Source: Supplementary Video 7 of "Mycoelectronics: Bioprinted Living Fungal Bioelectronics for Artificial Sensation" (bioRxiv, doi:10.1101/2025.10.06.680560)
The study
The authors print and grow living mycelium of the fungus Benniella erionia on soft graphene electrodes, and test the electrical behaviour of the network and the structure of its hyphae when the temperature changes.

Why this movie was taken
It looks at a thermal stimulus by fluorescence imaging, alongside the electrode recordings. Living mycelium (presumably B. erionia, the model species of the paper) is filmed by confocal microscopy with a voltage-sensitive dye, shown in green. The methods name one such dye, DiBAC4(3), at 2 µM with excess washed off; in general this dye enters cells more, and glows brighter, when the membrane is depolarised. The paper does not say what the bright green spots are. Single panel; printed labels give the stage, "Original State" in the first frame and "Recovery" in the last. Scale bar 25 µm. The temperature, its duration and the frame interval are not stated for this movie, no clock is printed, and many frames are repeats.

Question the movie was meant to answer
Does the dye fluorescence of the hyphae differ between the stages of a thermal stimulus, and if so where and how?

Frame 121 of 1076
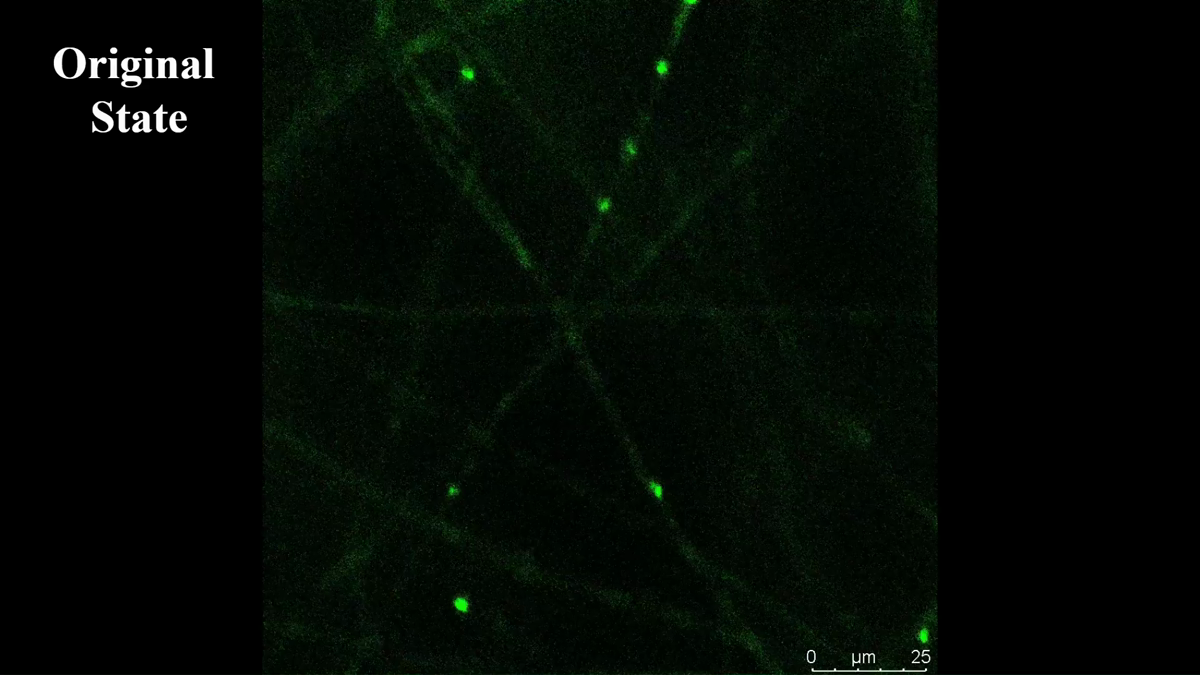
The mycelium is a network of long, tubular hyphae, each a plasma membrane inside a cell wall, crossing one another in several planes. In fungi generally, proton pumps hold the membrane strongly negative inside, and that voltage powers nutrient uptake. In relatives of *Benniella*, hyphae have few cross-walls, so cytoplasm and electrical changes can spread far along a filament. If the dye is DiBAC4(3), which is negatively charged, a polarised hypha largely keeps it out, while depolarisation lets more in, where it brightens on binding proteins and membranes. The experiment asks whether a thermal stimulus shifts this balance, and whether any shift is reversible.

At this baseline, most hyphae in focus, roughly 2–3 µm wide, carry only faint dye signal along their length, consistent with a polarised resting membrane, though one uncalibrated image cannot give a voltage, and hyphae out of the focal plane also look dim. Dye is concentrated instead in a few compact spots of about 1.5–2.5 µm, several strung along a single hypha. These are probably dye-binding internal compartments, such as lipid droplets or vacuoles, or locally depolarised or damaged patches; dye aggregates are also possible. Whether hyphal shafts or spots change with temperature is what later frames can test.

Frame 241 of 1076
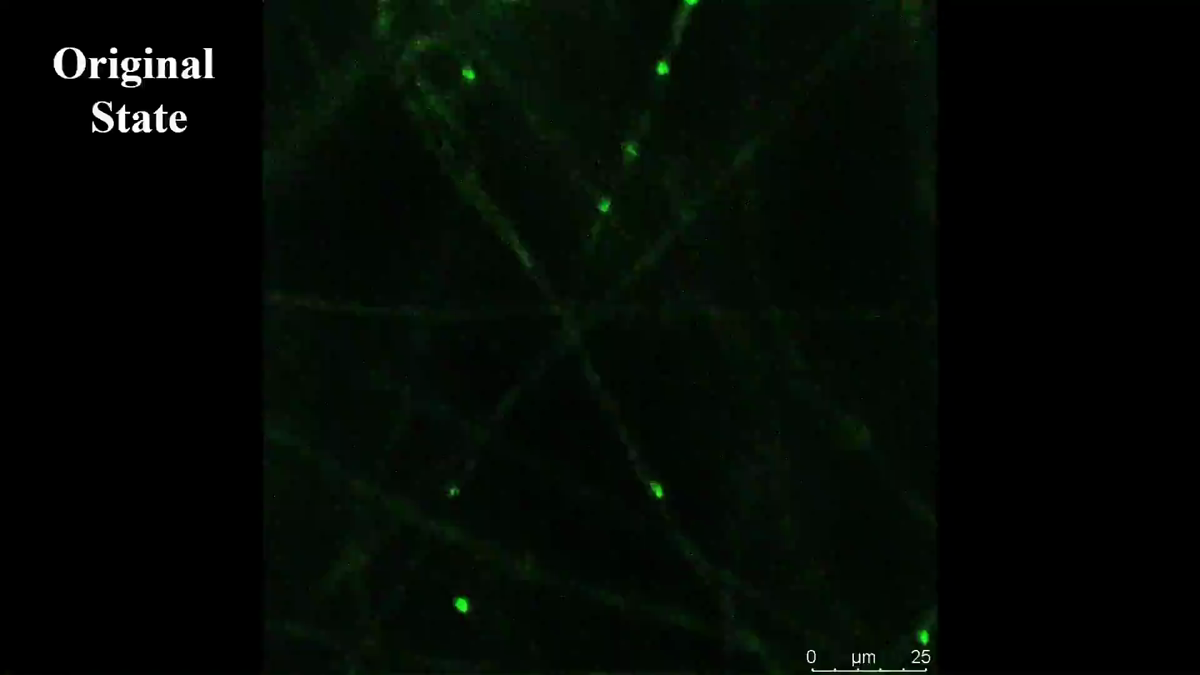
The mycelium is still in its resting state, and no membrane-voltage event is visible. Shaft and spot signals stay within about 5% of where they began, the background between hyphae is unchanged, and no hypha brightens along its length as it would if depolarisation were letting in more dye. The change in grain comes from video compression and is not evidence of hyperpolarisation.

The whole network drifts together by about 0.15 µm, and the picture is replaced roughly every ten frames, so successive scans are being shown and this is a real, steady baseline, although of unknown duration. The spots ride with that drift and keep their places along the hyphae. In many fungi, cytoplasmic flow and motor proteins carry vesicles and small organelles along hyphae, so fixed spots are more likely anchored or too large to be carried, or are dye stuck to the wall.

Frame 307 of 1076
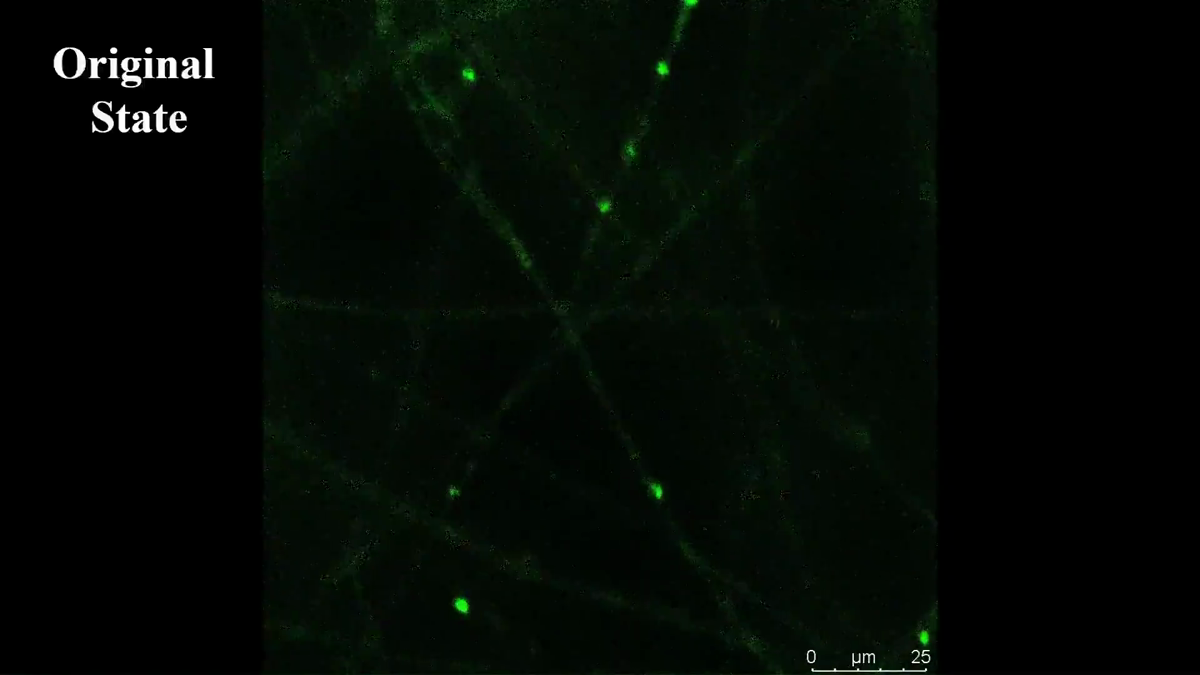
The mycelium still shows no voltage event: it remains labelled as unstimulated, and no hypha gains dye along its length, nor does any brightening travel along a filament or pass to a neighbour at a crossing. The spots, including the row along one hypha, keep their places and approximate brightness. The shafts only flicker in grain, without a consistent trend, as expected from scan noise and video compression on a weak signal.

One stretch of the long diagonal hypha, just before the central crossing, stays brighter than the rest of that hypha throughout. A lasting local difference like this probably reflects how much dye-binding cytoplasm or membrane lies in the focal plane, rather than a standing voltage difference, because continuous cytoplasm would tend to even out voltage over tens of micrometres. Brightness differences between places are therefore a poor guide to voltage here; changes at the same place after heating would be more informative.

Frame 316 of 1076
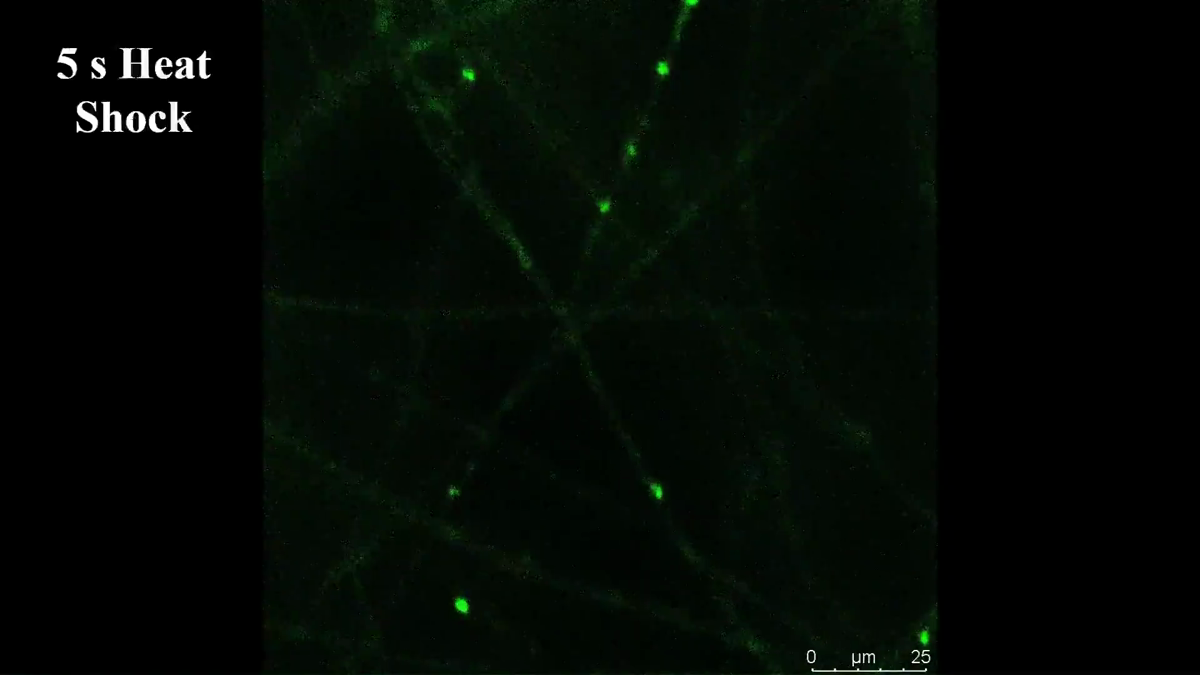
The mycelium now enters the stage labelled "5 s Heat Shock", but it shows no response yet: the shafts stay as faint as before, the spots keep their places and brightness, and no hypha swells, shifts or breaks. The label could mean a five-second exposure or five seconds into one, and the heating may not have begun in the imaged material.

Heat could push the membrane voltage either way. In other cells, warming loosens membrane lipids and can increase ion leak or calcium entry, which depolarises, but it also speeds proton pumps, which can hyperpolarise. If the dye is DiBAC4(3), it reports slowly, because it must cross the membrane and bind inside, typically over seconds to minutes. An unchanged signal at onset therefore does not rule out a fast voltage change. A response would probably appear as gradual, lasting brightening or dimming along whole shafts, although warming can also dim dyes directly.

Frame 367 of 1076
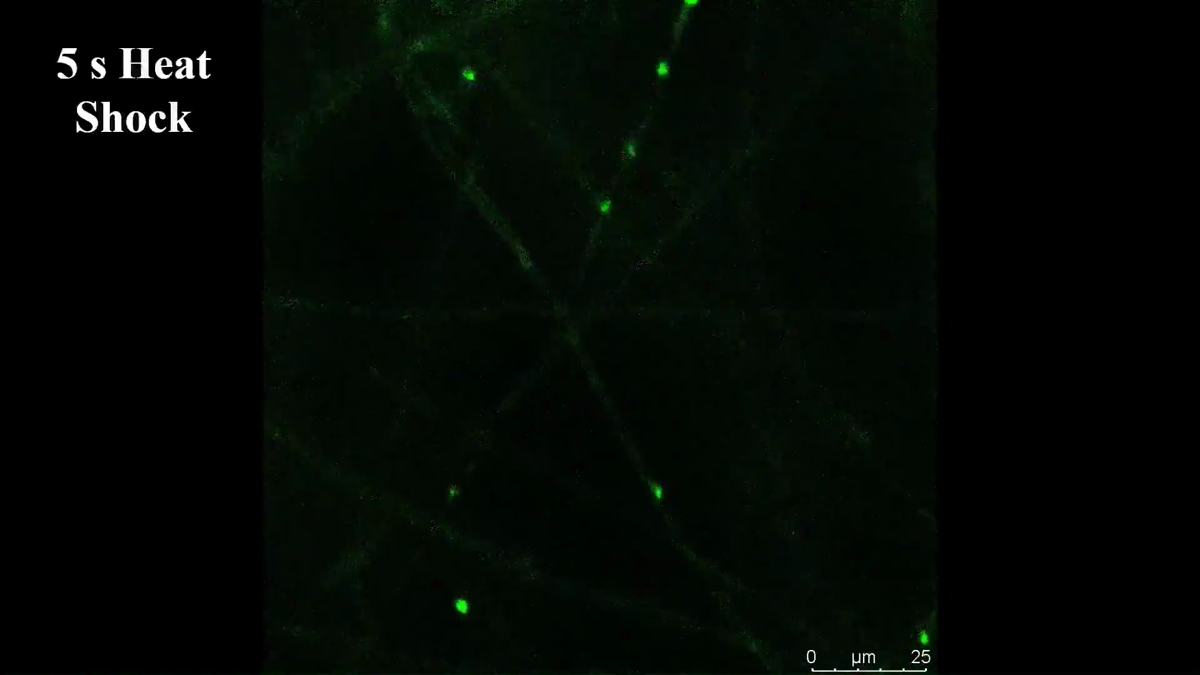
The mycelium begins to lose dye signal shortly after the heat-shock label appears, the opposite of a depolarisation-type response. From about frame 330 the fall is steady: by the end of the interval shafts, spots and the background between hyphae have each lost about 15%, where the whole baseline had varied by only a few per cent. The brightest spots look unchanged because they are close to saturation, but their outer parts shrink, and the small spot on the thin hypha below the crossing already loses about a third of its signal.

Hyperpolarisation, perhaps from faster proton pumping, could in principle drive a negatively charged dye out of the cytoplasm, but that should spare dye bound in the spots and would not darken the space between hyphae in step. A shared loss, from warmth weakening the dye, bleaching, a focus shift or less light reaching the detector, explains this more simply.

The hyphae keep their courses and the spots their places, so there is no visible collapse or rupture, although finer damage to membranes would escape this view.

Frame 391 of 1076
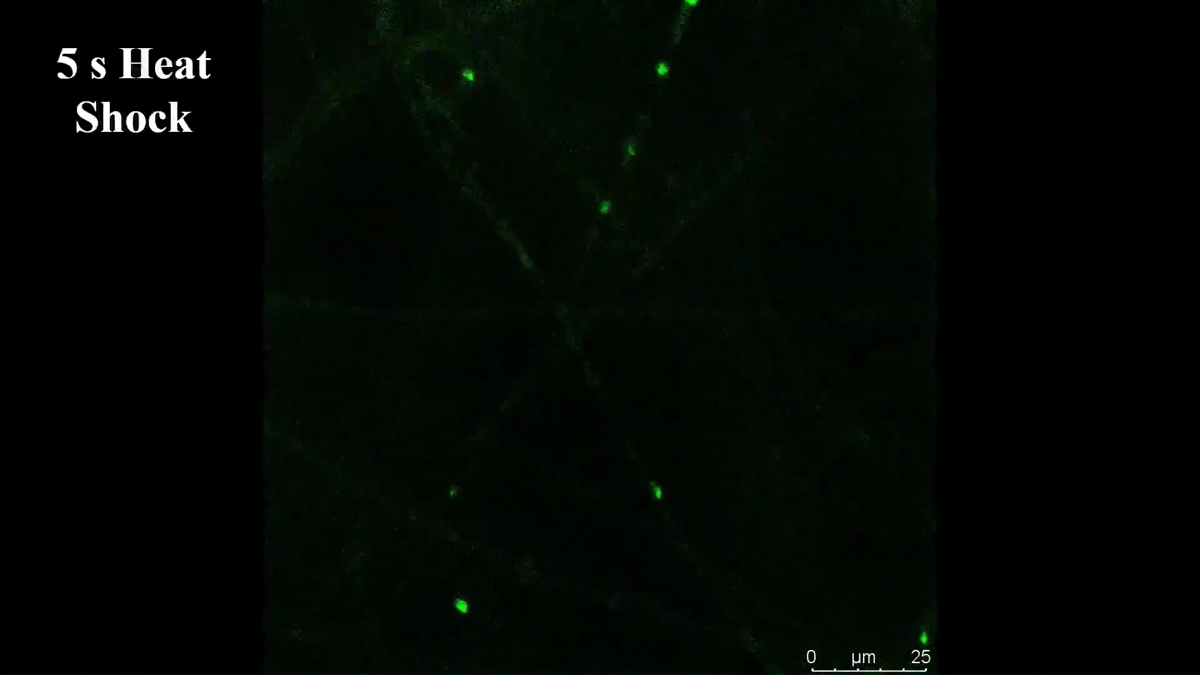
The mycelium keeps losing dye signal under the heat-shock label, the opposite of what depolarisation should give. The fade quickens and involves everything at once: over this interval shafts, spots and background each lose about another fifth, leaving the shafts at about 60% of their original signal. No front moves along a filament, so nothing here looks like a propagated electrical signal.

The spots are informative. The weaker ones, such as those in the row nearest the crossing, visibly dim, while the brightest only narrow, because their centres are near saturation. They do not broaden as they fade, as a simple blur would make them. Equal loss from cytoplasm, spots and the space around them argues against dye leaving only the cytoplasm, as hyperpolarisation would predict. Bleaching, warming of the dye, a focus shift or a loss of light could all contribute. Hyphae and spots stay in place, so no gross heat damage is visible.

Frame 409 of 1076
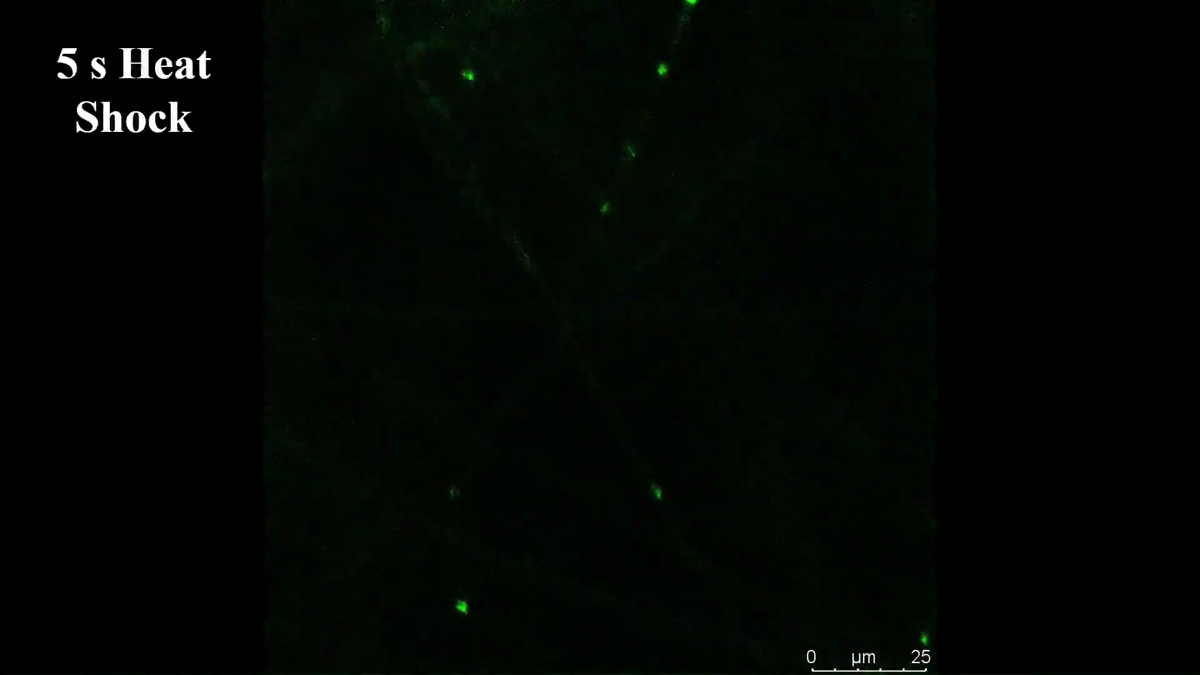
The mycelium loses still more dye signal under the heat-shock label, again in equal proportion: shafts, spots and the background between hyphae each drop by about 30% over this interval, leaving roughly 45% of the original signal. The horizontal hypha is almost undetectable by eye and the long diagonal one is reduced mainly to its brighter stretch before the crossing, because these weak signals approach the detection limit first. The bright isolated spot below the network now visibly shrinks, its near-saturated centre having hidden the earlier loss.

The fade comes in steps of about ten frames, each step a new scan, but the time between scans is unknown, so it gives no rate for a membrane process. If the dye is DiBAC4(3), hyperpolarisation could drive some of it out, but a common factor acting on hyphae, spots and surroundings fits better. Depolarisation alone would do the opposite. Hyphae and spots stay in place, so the vanishing shafts reflect lost signal rather than hyphae breaking down.

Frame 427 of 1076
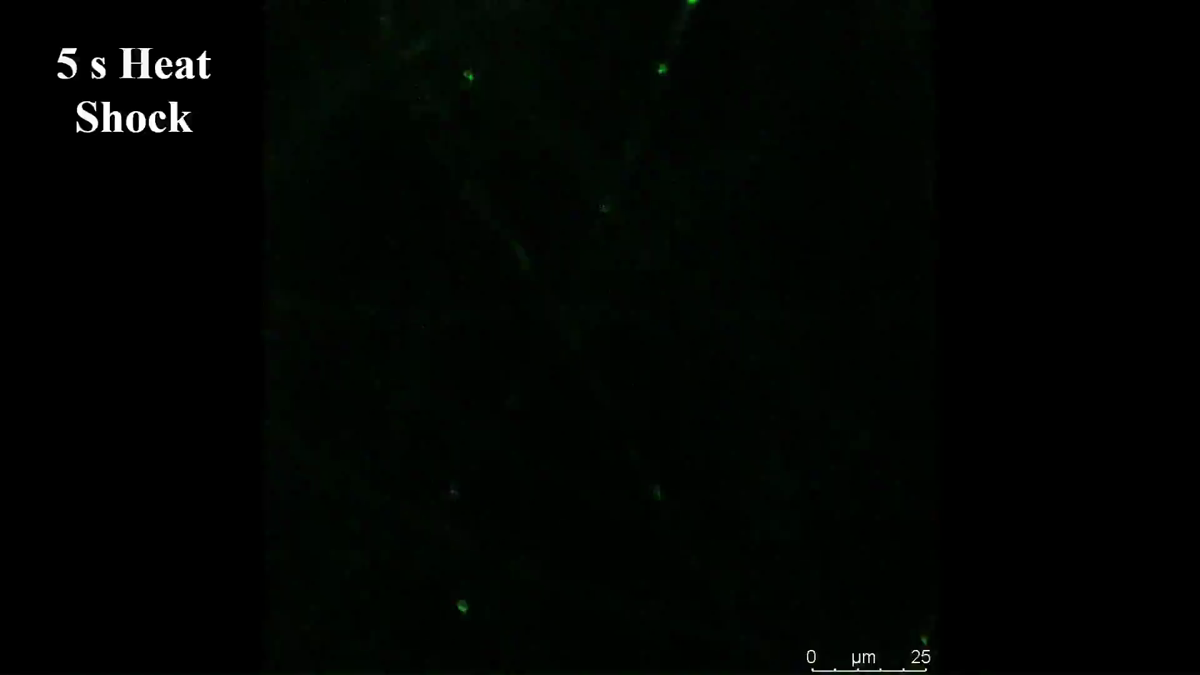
The mycelium's dye signal falls to about 30% of its original level, in spots, shafts and background alike, so whatever is reducing fluorescence acts on all of them. The loss is now visibly uneven across the field. Shafts near the broad upper hyphae keep about a third of their signal, while those in the lower part farthest from them keep about a sixth. The lower half of the long diagonal hypha and the middle spot of the row are barely detectable, and the bright isolated spot below the network dims strongly.

This gradient crosses separate hyphae and the space between them, so it is not a signal travelling along a filament. One side may be heated more, or a tilted sample may be leaving the focal plane on that side first. If the dye is DiBAC4(3), hyperpolarisation could expel it from the cytoplasm, but dye bound in spots should probably leave more slowly. The printed scale bar is unchanged, so the finished video itself was not faded. Surviving spots keep their places, but hyphae this dim can no longer be checked for damage.

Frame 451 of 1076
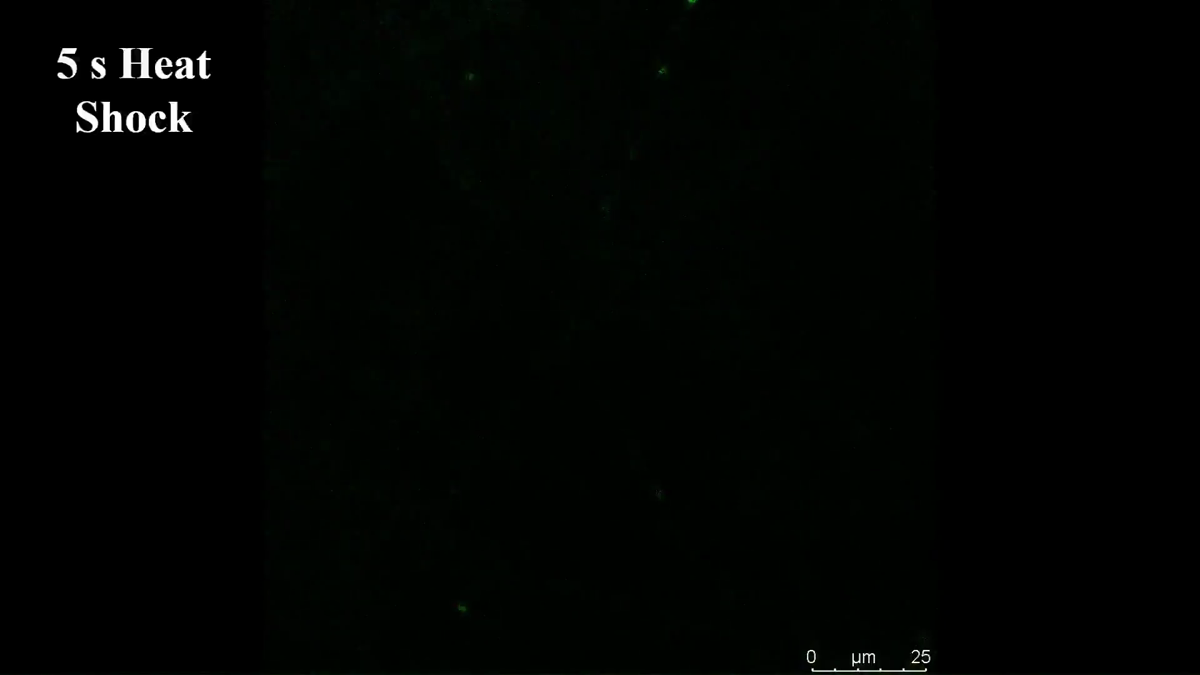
The mycelium has now lost about 90% of its dye signal, with hyphae, spots and background still falling together. The stretch of the long diagonal hypha before the crossing, the last shaft still clear, thins and then disappears. The spot nearest the crossing follows, and the brighter spots higher in that row, beside it and below the network shrink to faint points. Order of disappearance depends on two things: weak structures drop below detection first, and the lower region farthest from the broad upper hyphae stays ahead of the rest. Neither follows the path of a filament, so this is not a travelling electrical signal.

Hyperpolarisation might remove dye from cytoplasm, but would not readily explain such a deep loss from the spots. Focus loss on a tilted sample could give the side-to-side difference, yet no hyphae at other depths come into view and the spots do not broaden. Heat-weakened emission, bleaching or a loss of light along the optical path would dim everything in proportion. The remaining spots hold their places, but voltage and hyphal integrity can no longer be judged.

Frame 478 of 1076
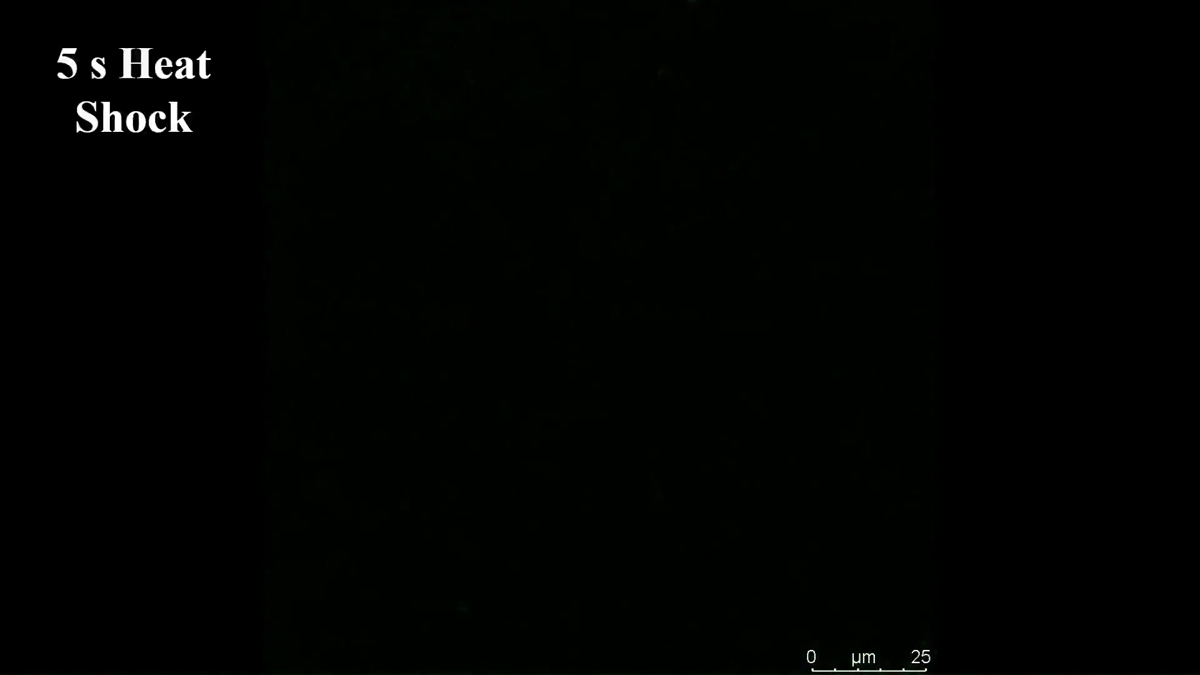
The mycelium's dye signal now drops essentially below detection, to about 2% of its starting level or less. The last spots, those in the upper row, beside it and below the network, dim together, most sharply early in the interval. Only two or three faint traces persist in place before they too almost vanish. The spots do not move, spread or flare as they go, so nothing suggests compartments bursting and spilling dye into the cytoplasm.

So complete a loss is hard to explain by voltage alone. In yeast, a hyperpolarising stimulus lowered DiBAC4(3) signal by only about 25% over 20 minutes (PMC11323469). Warm dye alone is also doubtful unless heating was severe, since even a purpose-built thermal probe changes by about 4% per degree (PMC5942359). Bleaching, the whole network leaving the focal plane, or a loss of excitation or collected light can each remove nearly everything.

A dark field does not mean dead or absent hyphae. If signal returns in the same spots and shafts, that would argue against permanent bleaching or loss of structure.

